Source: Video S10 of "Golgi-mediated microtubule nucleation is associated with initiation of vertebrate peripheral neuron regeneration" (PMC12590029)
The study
The authors dissect and dissociate dorsal root ganglia from adult rats, which cuts the sensory neurons' axons (the injury), then culture the single neurons and study what the Golgi, microtubules and associated proteins do afterwards. AKAP9 is a scaffolding protein studied for its part in microtubule nucleation.

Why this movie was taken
It is part of a test of AKAP9 by CRISPR knockout, compared with neurons not given the knockout construct. The neuron was transfected with GFP-GPI (green, labels cell membranes) and an AKAP9-targeting CRISPR construct that also expresses cytoplasmic blue fluorescent protein (shown in magenta, marks cells carrying the construct). Single panel, widefield time-lapse, deconvolved, 40x objective. It covers 48 to 64 h post-injury in 73 frames; the methods give one image every 10 to 20 min. No clock or scale bar is seen in the two frames checked; scale unknown.

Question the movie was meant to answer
How do the shape and outline of a neuron carrying the AKAP9 knockout construct behave over this period, and does it have, gain or lose any extensions?

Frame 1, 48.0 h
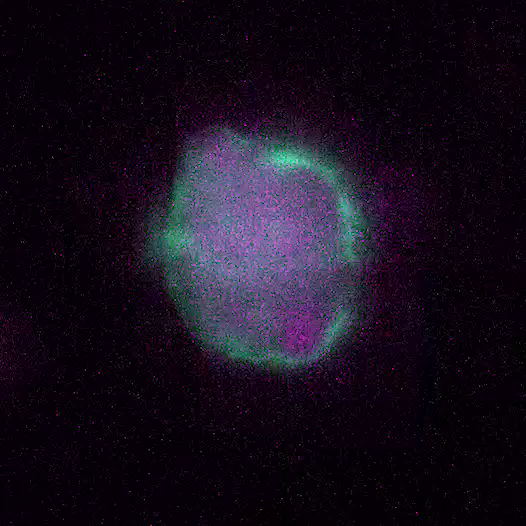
This is the cell body of an adult sensory neuron, two days after dissociation severed its axon. An intact dorsal root ganglion neuron has a single stem axon that splits toward periphery and spinal cord. After injury, the soma must make membrane through its ER and Golgi, deliver it to the surface, and build microtubules to support new neurites. AKAP9 is known from other cells to anchor microtubule-nucleating complexes at the Golgi, so the knockout construct tests whether regrowth needs that scaffold.

At 48 h the neuron is a rounded soma with no neurite visible. GFP-GPI, a lipid-anchored protein that reaches the surface through the secretory pathway, outlines the cell, so at least some membrane cargo has been delivered. The outline is uneven, with bright arcs, fainter gaps, a blunt corner and a slight bulge on one flank; these could be membrane folds or small protrusions, or simply surface out of focus. BFP fills the cytoplasm, confirming that the cell carries the construct, though not that AKAP9 is gone. One pocket near the edge is rich in BFP but poor in GFP-GPI. It may be an off-centre nucleus, which small soluble proteins can enter, or a membrane-poor patch of cytoplasm; one frame cannot decide.

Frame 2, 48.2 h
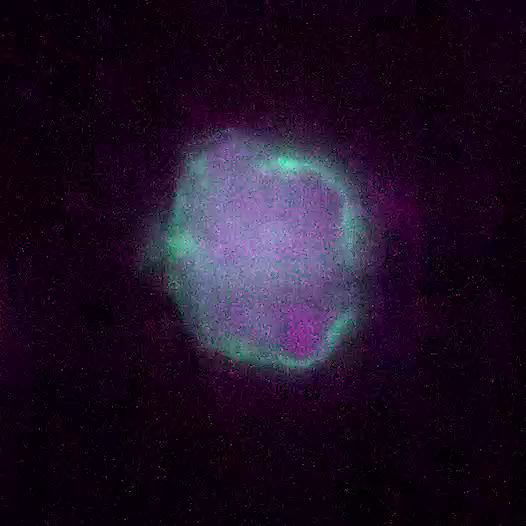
The neuron keeps its rounded shape over this first interval of roughly 13 minutes and puts out no neurite. The strongest GFP-GPI patches stay at the same places on the soma's edge, so they are probably lasting features such as folds, small protrusions or a stretch of membrane seen edge-on, rather than noise. The faint membrane-labelled bulge on one flank also persists without lengthening clearly, so it cannot yet be called an extension.

The BFP-rich, GFP-GPI-poor pocket remains too and looks slightly broader, with the surface membrane curving more closely around it. That rules out a momentary fluctuation but still fits either an off-centre nucleus or organelle-poor cytoplasm pressed against the cortex, perhaps an early bleb. A small focus shift could account for these slight differences.

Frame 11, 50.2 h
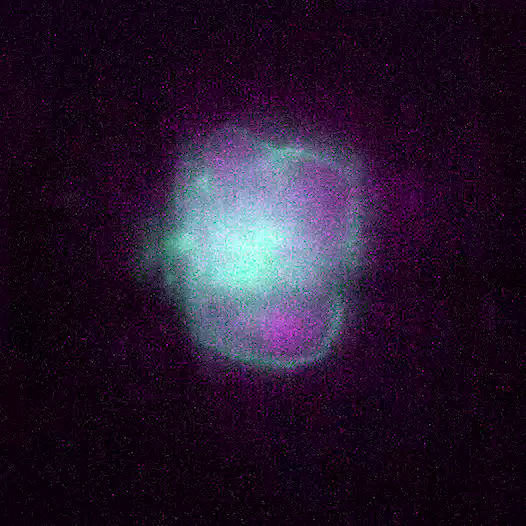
The neuron fills with reporter and reorganises its soma, separating a membrane-rich centre from clear cytoplasm at its edge, but it grows no neurite. GFP-GPI over the soma rises by about half by 50.0 h and BFP by about a fifth. Central GFP-GPI rises by about two thirds, while the edge opposite the spur dims by about a third and the far end stays level. A simple brightness change would lift all of them, so newly made cargo is probably accumulating in the ER and Golgi, though endocytosis, soma thickness or focus could contribute. The pool's straight lower border lies on a fixed dark line that runs beyond the cell, so that edge is not a real compartment boundary.

Besides the original BFP-rich, GFP-GPI-poor pocket, a second swells outward at another edge by about 49.3 h, then flattens by 50.2 h, while a third becomes distinct by 49.8 h. Several such pockets cannot all be nuclei, so cytoplasm-filled blebs now seem likelier, although the original could still be the nucleus. In other cells, actomyosin pressure drives blebs where membrane loosens from the cortex. The flank bulge has lengthened only slightly. None of this can yet be pinned on AKAP9 loss.

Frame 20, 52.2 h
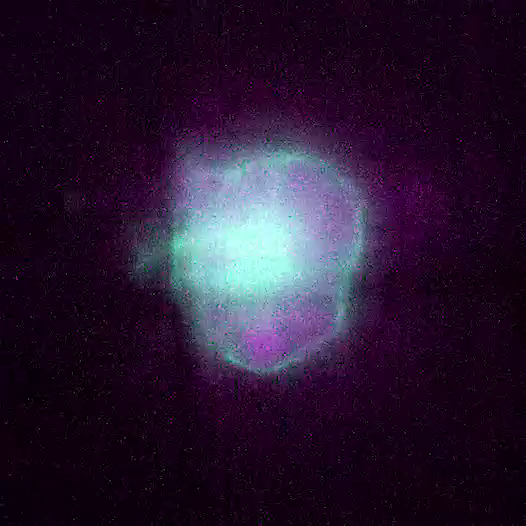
The neuron keeps remodelling its soma without starting a neurite. The compact BFP-rich pocket shifts gradually along the cell edge, and the membrane follows: the soma narrows around it while the neighbouring edge flattens. The upper pocket that opened near the flank bulge dims after 50.9 h as its edge draws in, whereas the one across the soma persists and rounds outward. Typical blebs in other cells refill with cortex and retract within minutes, so pockets lasting hours are probably slower cortical deformations, and my earlier bleb reading was too strong. The compact one could still be a displaced nucleus.

The central GFP-GPI pool grows and brightens, consistent with synthesis outpacing export or with internalised membrane collecting there. Parts of the rim also sharpen, so the earlier rim fading was not a lasting loss of surface marker. The flank bulge now looks like a short, faint spur, but its tip has barely advanced, so it does not amount to outgrowth.

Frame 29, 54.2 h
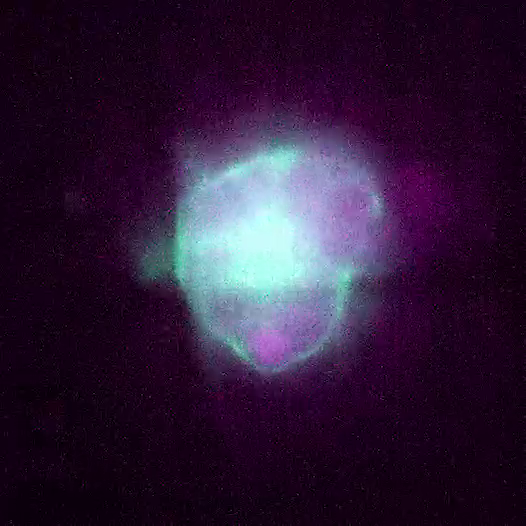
The neuron pushes out one side of its soma as a broad lobe, but extends no neurite. The pocket across from the spur changes little until about 53.3 h. It then swells outward over the next hour, leaving a notch where its edge meets the narrower part of the soma. The lobe is rich in BFP, and its GFP-GPI rim thins to a short patch, as expected if pressurised cytoplasm is bulging where the cortex is weak. Defocus could also explain the missing rim. This slow bulge partly revives the bleb idea, though it is broader and slower than typical blebs.

Elsewhere the surface straightens and the soma tapers around the compact BFP body, suggesting uneven cortical tension. That body now looks like a sharply bounded disc, favouring a discrete structure, perhaps a small nucleus, nucleolus or BFP inclusion, over a bleb. The central GFP-GPI pool persists without clear further growth, while the flank spur blunts rather than advances, so the stored membrane is not visibly feeding outgrowth.

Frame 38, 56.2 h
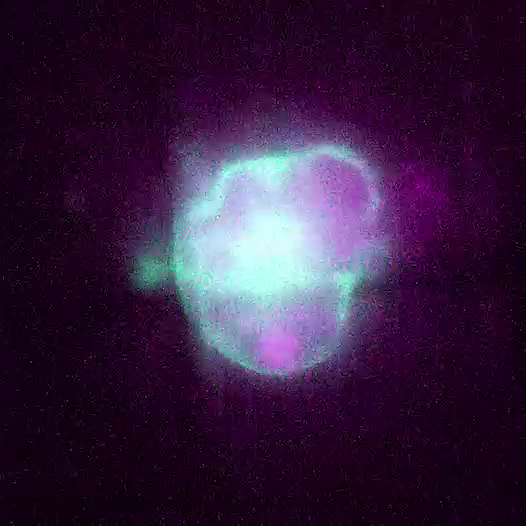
The neuron holds its lobe and keeps reshaping its cortex, still without a neurite. GFP-GPI now traces a nearly continuous rim over the lobe's outer edge, clearest from 56.0 h. Membrane may have been added there or come into focus, so the faint rim at 54.2 h is weak evidence for a failing cortex. BFP concentrates within this rim while GFP-GPI stays low, consistent with cytoplasm that excludes membrane organelles, though a nucleus there is also possible.

The opposite, tapered end rounds out around its BFP body, suggesting local tension has eased. Between 56.0 and 56.2 h, the shoulder above the spur dents inward under a thick GFP-GPI band, probably a membrane fold or local contraction, but so far seen only once.

The central pool now looks richer in BFP too, so soma thickness may add to its brightness alongside stored or internalised membrane. The spur gains about half as much GFP-GPI again and draws into a compact knob, so membrane collects there or comes into focus. It carries little BFP above the soma's glow, as expected of a fold, fine protrusion or membrane cluster with little cytoplasm. Its tip does not advance steadily, so this is not outgrowth.

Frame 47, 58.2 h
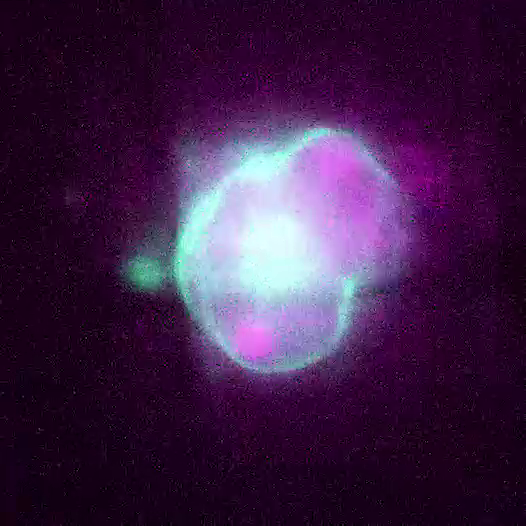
The neuron enlarges its lobe into a broad, BFP-rich dome, again without a neurite. Growth is clearest from 57.3 h, outward and toward the notch, where the narrower soma's GFP-GPI edge stays in place like a collar. Cytoplasm is probably being pushed past a stiffer cortical ring into a weaker region, though a fixed dark line crosses the field at the notch and sharpens its look. The lobe's rim becomes faint and diffuse as it expands, then sharpens at its top by 58.2 h, so stretching and focus are hard to separate.

GFP-GPI in the centre draws into a rounder, more compact mass, consistent with membrane organelles clustering while soluble BFP fills the lobe. The shoulder dent smooths, reappears as steps around 57.6–57.8 h, then smooths again, favouring reversible cortical folding. The compact BFP body slides along the opposite edge toward the spur side, and the soma's taper shifts with it before rounding off.

The spur's knob rounds up and brightens by about a fifth. Its link to the soma keeps roughly the same GFP-GPI signal and only looks fainter beside the brighter knob, so the knob probably stays attached. It gains membrane signal without growing into a neurite.

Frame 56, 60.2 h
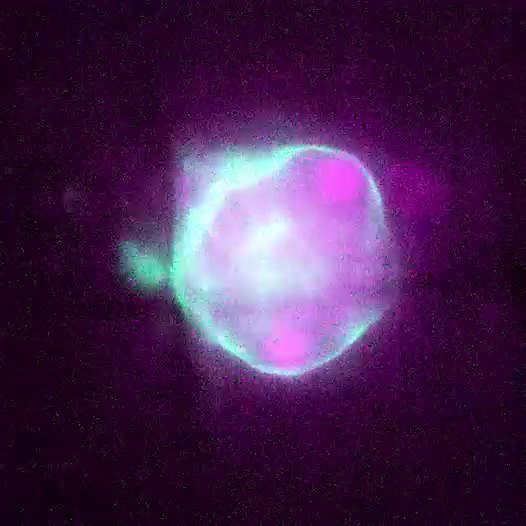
The neuron merges its lobe into a single rounded soma, mainly by opening the notch, still without a neurite. Until about 59.1 h the GFP-GPI collar holds its place. It then swings outward by nearly a fifth of the soma's width by 60.2 h, while the lobe's outer edge pulls in by a smaller amount. The cortical constriction probably relaxed, letting cytoplasm redistribute. A companion neuron without the construct also loses a rounded, GFP-GPI-poor lobe over about 2 h, before its first neurite, so such lobes need not reflect AKAP9 loss.

BFP in the lobe gathers into a round body by 58.7 h and stays there, resembling the compact one at the opposite edge, which now slides away from the spur side. Each is only about a fifth of the soma's width. Two such bodies make a nucleus a poor explanation for both; BFP-rich inclusions or small blebs seen face-on are possible.

The central GFP-GPI pool shrinks and dims after 59.1 h as the rim brightens around much of the cell, including the shoulder and spur flank but also the far end. Membrane may be reaching the whole surface, or the focal plane may have moved toward the cell's equator. The spur's link brightens and its knob lengthens slightly, but it does not grow into a neurite.

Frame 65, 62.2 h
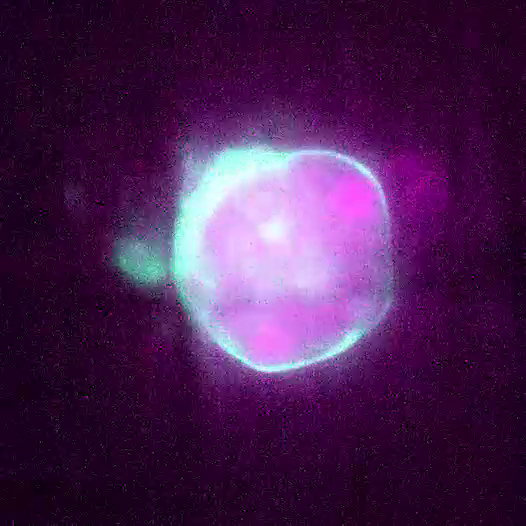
The neuron finishes absorbing its lobe and settles into a smoother, rounded soma, still without a neurite. The last dent where lobe met shoulder flattens by 60.9 h, and a thin GFP-GPI rim closes most of the faint gap along the former lobe, as expected if cortical tension has evened out. Outline changes are small after that.

Inside, the broad central GFP-GPI pool contracts to one compact focus by about 61.3 h and then holds. This could be clustered Golgi or recycling endosomes, but no organelle marker identifies it. Meanwhile the spur-side crescent thickens, although its signal is at the top of the display range, and the far edge also brightens. Membrane may be redistributing to much of the surface, or folded, tilted surface may be coming into focus; neither points to delivery aimed at the spur. The spur itself stays a short knob, joined to the soma by a dimmer but continuous link.

Both BFP-rich bodies slide the same way around the edge, so the cytoplasm or cortex may be turning slightly. The body opposite the former lobe loses contrast as BFP spreads around it, through mixing or defocus.

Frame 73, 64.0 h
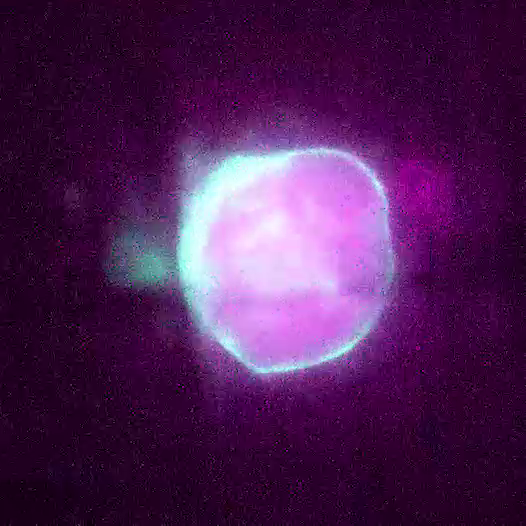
The neuron ends the film as a rounded soma without a neurite, while its interior becomes less compartmented. Both BFP-rich bodies lose their borders from about 62.9 h and are no longer distinct by 63.8 h. They may be dispersing into the cytoplasm, which would weaken the idea of stable inclusions, or moving out of the focal plane. The surface rim stays sharp, but the spur blurs and dims, so some focus drift is possible.

The compact GFP-GPI focus I thought had settled also spreads, becoming a broad, patchy central area by 63.8 h. Clustered membrane organelles may be loosening, though this could equally be a different depth of the same pool; its straight lower edge is again the fixed dark line. A blunt corner persists at the end opposite the shoulder and sharpens in the last frame.

Over 16 h this neuron reshaped its cortex and membrane repeatedly, but its spur reached only about a quarter of the soma's width and never became a neurite. Companion neurons without the construct carry long, branched neurites, so the contrast fits impaired regrowth after AKAP9 targeting. One cell, with no measure of AKAP9 loss, cannot establish the cause.

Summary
After axotomy, a sensory neuron must synthesise membrane, send it through its ER and Golgi and build microtubules before a neurite can extend. AKAP9 is known from other cells to support microtubule nucleation at the Golgi (PMC4639703), so targeting it tests one link in that chain. This construct-positive neuron stayed a soma without a neurite from 48 to 64 h, yet was far from static. GFP-GPI and BFP over the soma both nearly doubled, probably through continued expression, although a faint object outside the cell also brightened, so some brightness scaling is possible. By 50.2 h GFP-GPI had concentrated centrally while BFP-rich, membrane-poor pockets formed at the edge. From about 53.3 h one pocket swelled into a lobe, which became a broad dome by 58.2 h behind a collar-like notch. The notch opened after 59.1 h and the lobe was absorbed by about 60.9 h, probably as cortical tension evened out. Two BFP-rich bodies were distinct at 60.2 h and gone by 63.8 h. By 64.0 h GFP-GPI outlined a rounded soma, thickest on the spur side, and the rim at the far end was about twice as bright as at the start. Surface delivery was therefore probably not abolished, although focus may contribute and GFP-GPI may partly predate any AKAP9 loss.

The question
The neuron remained compact and neither gained nor lost a neurite. Its outline changed mainly through the lobe, present at 56.2 h, merging by 60.2 h and absorbed by 64.0 h. Its one extension-like feature, a flank bulge at 48.0 h, became a short knob by 56.2 h, roughly a quarter of the soma's width at 60.2 h. It was rich in GFP-GPI but carried little BFP, blurred by 64.0 h and never became sustained outgrowth. The movie answers the descriptive question clearly for this neuron, apart from thin or out-of-focus processes. Companion films without the construct show what regrowth looks like: one neuron, probably over this same period, already has several long branched neurites, and another starts its first neurite roughly 9–10 h into its film. The AKAP9 question is still answered only partly: this is one cell with no measure of AKAP9 loss, the knockout film at 24–40 h shows a few thin, short processes, and adult sensory cultures are routinely scored by the share of neurons that bear neurites (PMC6191510), so some stay without them anyway.

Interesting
1. The neuron inflated and reabsorbed a lobe over about 7.5 h, far slower than typical blebs. This could reflect local cortical weakness and relaxation of a contractile collar. A companion neuron without the construct also reabsorbed a rounded, GFP-GPI-poor lobe before it regrew, so the lobe is probably not an AKAP9 effect. I am confident of the shape change but not its cause. Imaging F-actin and myosin II, with blebbistatin and matched controls, would test it; viability dyes would check for stress.

2. Two rounded BFP-rich, GFP-GPI-poor bodies, each about a fifth of the soma's width, slid along the edge, then lost definition. They could be inclusions, organelle-free cytoplasm or, for one, a nucleus. Similar pockets appear at the soma edge in the earlier knockout film. I am fairly sure they are real, unsure what they are, and defocus may explain their loss. Confocal stacks with nuclear and ER markers, plus FRAP of BFP, would distinguish these.

3. The central GFP-GPI pool shrank after 59.1 h as the rim brightened around much of the cell, not only at the spur-side crescent. That could be a late wave of surface delivery, but it does not look aimed at the spur, and a shift of focus toward the equator would look the same. My confidence in delivery is low. Synchronised cargo release imaged in confocal stacks, with Golgi and endosome markers, would test it.

